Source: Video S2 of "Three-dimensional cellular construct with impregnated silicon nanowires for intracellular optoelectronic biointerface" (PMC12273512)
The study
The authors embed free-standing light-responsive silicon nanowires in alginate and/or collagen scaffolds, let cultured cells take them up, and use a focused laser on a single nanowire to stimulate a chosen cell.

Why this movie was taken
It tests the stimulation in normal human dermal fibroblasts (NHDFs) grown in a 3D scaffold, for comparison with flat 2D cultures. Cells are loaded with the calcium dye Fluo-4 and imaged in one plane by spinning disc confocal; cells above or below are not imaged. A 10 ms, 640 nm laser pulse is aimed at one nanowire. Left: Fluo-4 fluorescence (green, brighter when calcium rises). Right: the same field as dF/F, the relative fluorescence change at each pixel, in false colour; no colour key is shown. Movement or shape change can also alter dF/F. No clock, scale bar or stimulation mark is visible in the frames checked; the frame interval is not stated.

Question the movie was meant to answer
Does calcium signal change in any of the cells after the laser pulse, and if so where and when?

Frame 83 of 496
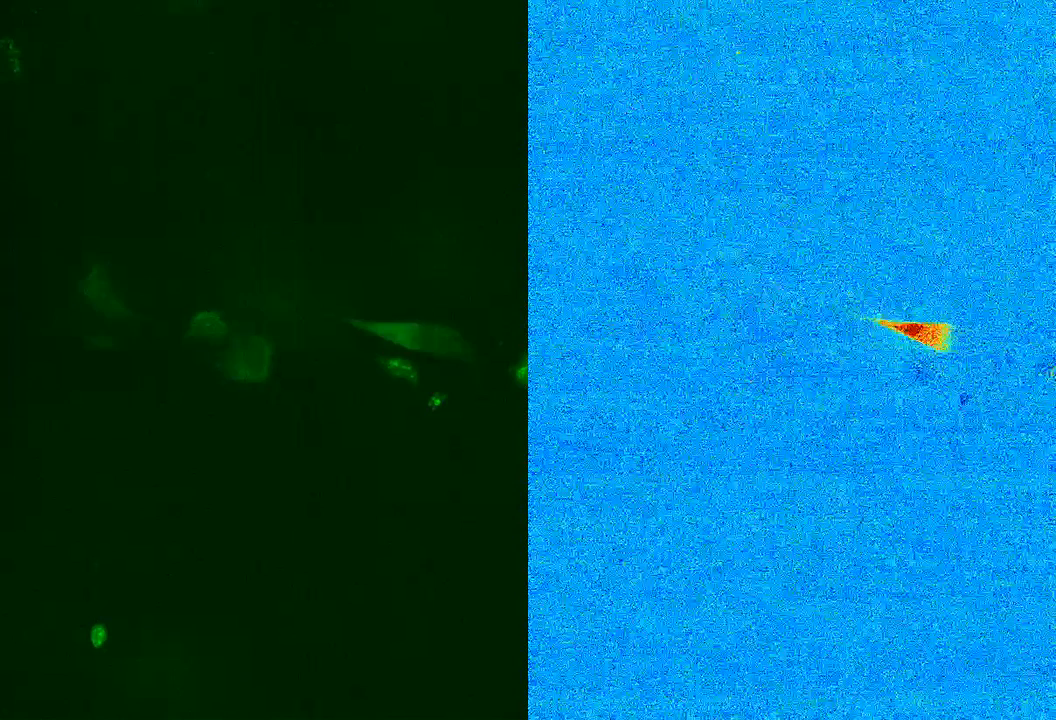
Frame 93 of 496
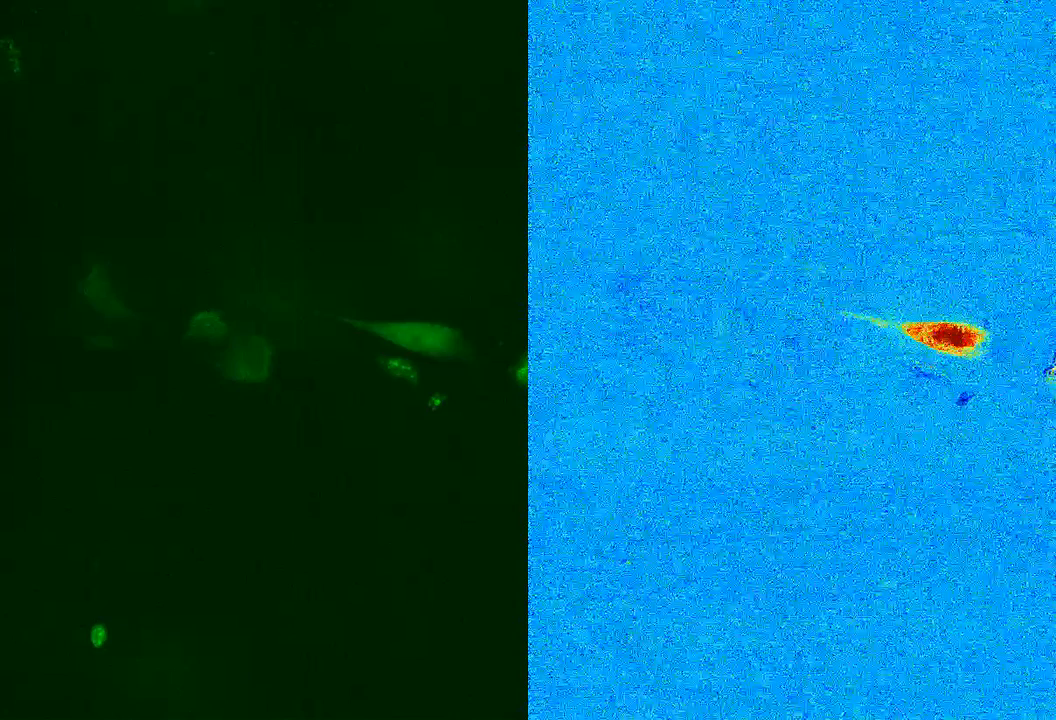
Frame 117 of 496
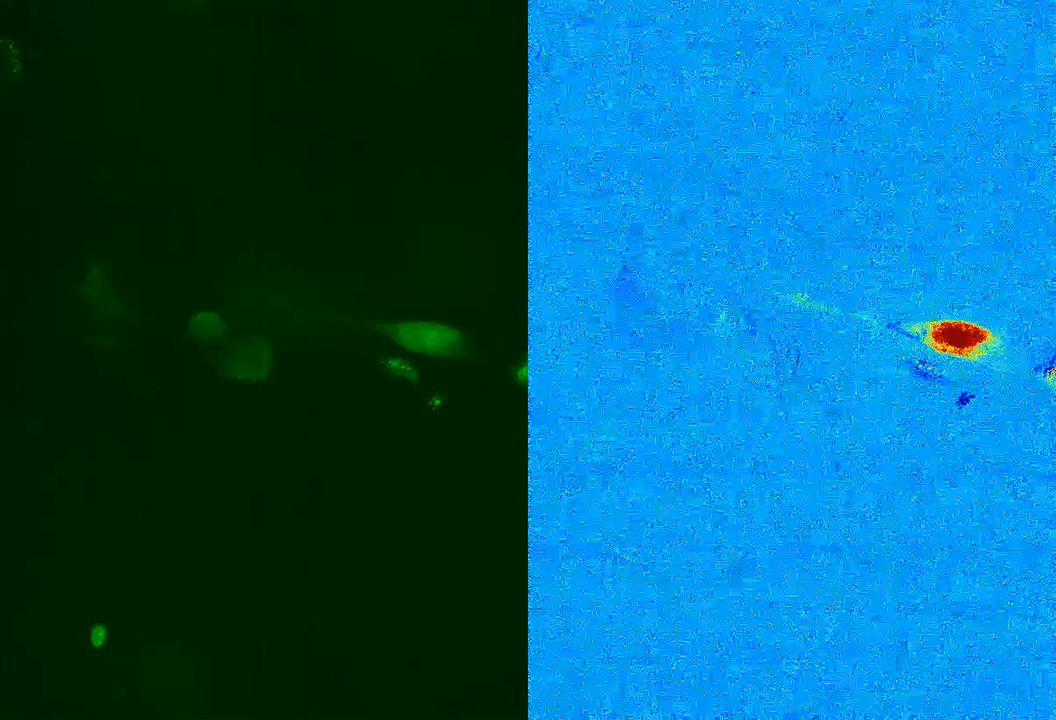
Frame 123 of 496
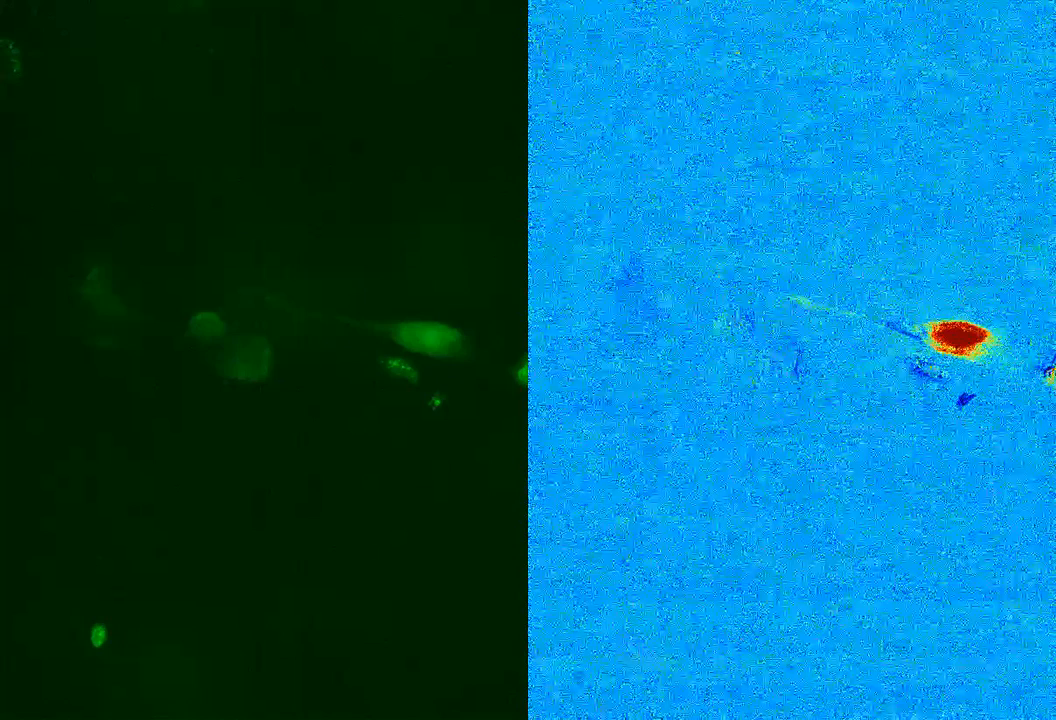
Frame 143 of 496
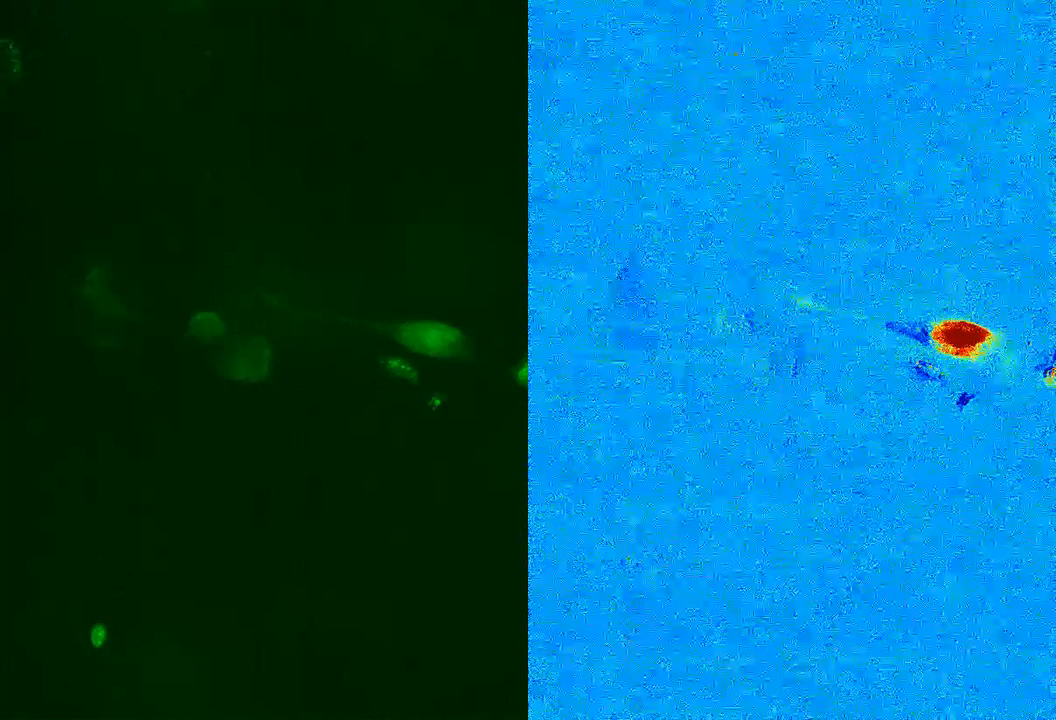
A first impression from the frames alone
Neighbours on opposite sides move away from the activated cell, as if gel tension were released. Seen: the edge body develops a paired rise and dip in dF/F, and the smaller cell of the pair a rise on its far side with a dip facing the spindle. The notes measured shifts of about 4-6% of the spindle's width, both outward, while the distant granular body stays nearly fixed. Known: a contracting, adherent fibroblast pulls surrounding matrix inward. Inference: the spindle was holding the gel under tension and lost grip, so the gel recoiled. Opposite directions argue against stage drift. Swelling of the gel or local heating could also push objects outward.

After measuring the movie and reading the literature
Neighbouring cells shift apart after one fibroblast is hit
In one movie, when a laser pulse on a nanowire triggers one skin fibroblast in a soft 3D scaffold, two cells on its left and one cell body on its right shift outward by very roughly 0.3 to 1 micrometre and stay there, possibly because the struck cell lets go of material it was pulling; the paper's calcium map colours the resulting edges as if calcium had arrived.

The cause could not be tested: there are no matrix beads, no cell-free hit and no contractility blocker. What follows is a confirmed motion with a tentative explanation.

The first reader saw neighbours on two sides of the activated fibroblast move outward. In this movie 3 of 3 well-contrasted objects along the spindle's axis do so. The smaller pair cell moves about 1.5 px left (roughly 0.5 um) by tracking and by a separate dF/F fit. The larger pair cell moves the same way, but the two measures disagree on size (1.44 against 0.77 px). The edge body moves right and down; its late rightward part is not significant in the dF/F fit, and it is the only object on that side. Positions are flat before the pulse and depart at or soon after calcium onset at frame 83: the edge body by 85-87, the pair detectably between 83 and about 98 depending on the measure. The shift does not reverse when spindle calcium recovers. A distant body barely moves, so drift is excluded.

The struck cell also changes lastingly. Its tapered left flank, near the nanowire marked in Fig. 5C, goes dark and the cell shortens. Contraction with intact grip should draw neighbours inward. Lost attachment and recoil of a pre-stressed scaffold fits better, and I give it about 45%. Several measurements do not help it: the nearer pair cell does not move more than the farther one, half-times differ, the edge body moves off-radially, and two off-axis objects disagree, one slightly inward and one outward. Debris and a far cell dim, so depth motion is plausible, and lasting swelling is not excluded.

It repeats in 0 of 4 other movies. The one usable 3D comparison shows calcium without visible withdrawal and no comparable displacement. A 2D movie shows that slow 1-2 px creep of one cell can occur without a pulse.

The passages of the paper read do not discuss motion. Its Fig. 5C arrival map colours crescents on the left margins of both pair cells, and the edge body. By position these match the displacement rises, and the workflow in Fig. S8 shows no registration. The adjacent cell's delayed whole-cell rise is genuine and is what the paper plots.

Matrix relaxation after loss of cell force is standard. What remains is a new setting for a known effect, and a caution about reading motion as calcium in 3D.

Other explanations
1. Swelling, pressure, bubble or heating at the nanowire pushing outward (20%). For: onset near the pulse; debris tracks outward. Against: displacement grows for about 150 frames after a 10 ms pulse and persists; adjacent cell is not pushed away. Lasting cell swelling is not excluded.
2. Scaffold moving in depth, seen as sideways shift of tilted cells (15-20%). For: debris and far-left cell dim from the pulse on and stay dim. Against: pair-cell fit is a dipole with almost no brightness change. Could accompany recoil.
3. Neighbours moving actively, or calcium in the edge body (10%). For: edge body early brightness term +0.05 to +0.09; different half-times. Against: paired rise and dip; no whole-cell calcium rise in the pair.
4. Stage drift, splice or codec (under 5%). Against: opposite directions, near-fixed distant body, two panels agree. About 39% of frames nearly repeat the previous one.
5. Chance slow creep (about 5%). For: 1-2 px creep without stimulation in one cell of mmc4. Against: flat for 80 frames, then several objects move.

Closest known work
Nearest opened: PMC6946139 (passages), matrix displacement around 3D endothelial sprouts at 4 s to 1 min, with cytochalasin D relaxation as stress-free reference. Same: matrix moves back when cell force is lost. Differs: beads, drug, sprouts, minutes to hours.
PMC3066163 (passages opened): 3D traction microscopy of fibroblasts on gel surfaces, detachment giving the undeformed reference and peeling during locomotion. Differs: no photostimulation, 35 min steps.
PMC6478854 (abstract only): fibroblast contractions deform collagen over several hundred micrometres. Differs: contraction, not release.
PMC3316584 (abstract only): bead displacements around invading cancer cells in 3D.
Left as new: only the setting, i.e. outward shift of neighbours after one nanowire-stimulated fibroblast, and its appearance in a calcium-arrival map. None of the 8 searches (titles and abstracts) returned that.

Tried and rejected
Rejected: uniform stage drift; codec alone; calcium as the source of the pair's signal. Not usable: distance law (too few objects; larger pair cell contradicts simple decay); right-hand dot (lost); debris (intensity change mimics motion); mmc6 and mmc4 as clean controls (drift, beating); the tracked 0.3 px shift of the stimulated mmc5 cell (biased by brightness change); exact retraction onset (calcium moves the contour). A check returned nothing and was redone as a check. Withdrawn from my first version: departure of all neighbours within 0.1 s, displacement simply falling with distance, and the off-axis cell as support for an axial force pair.

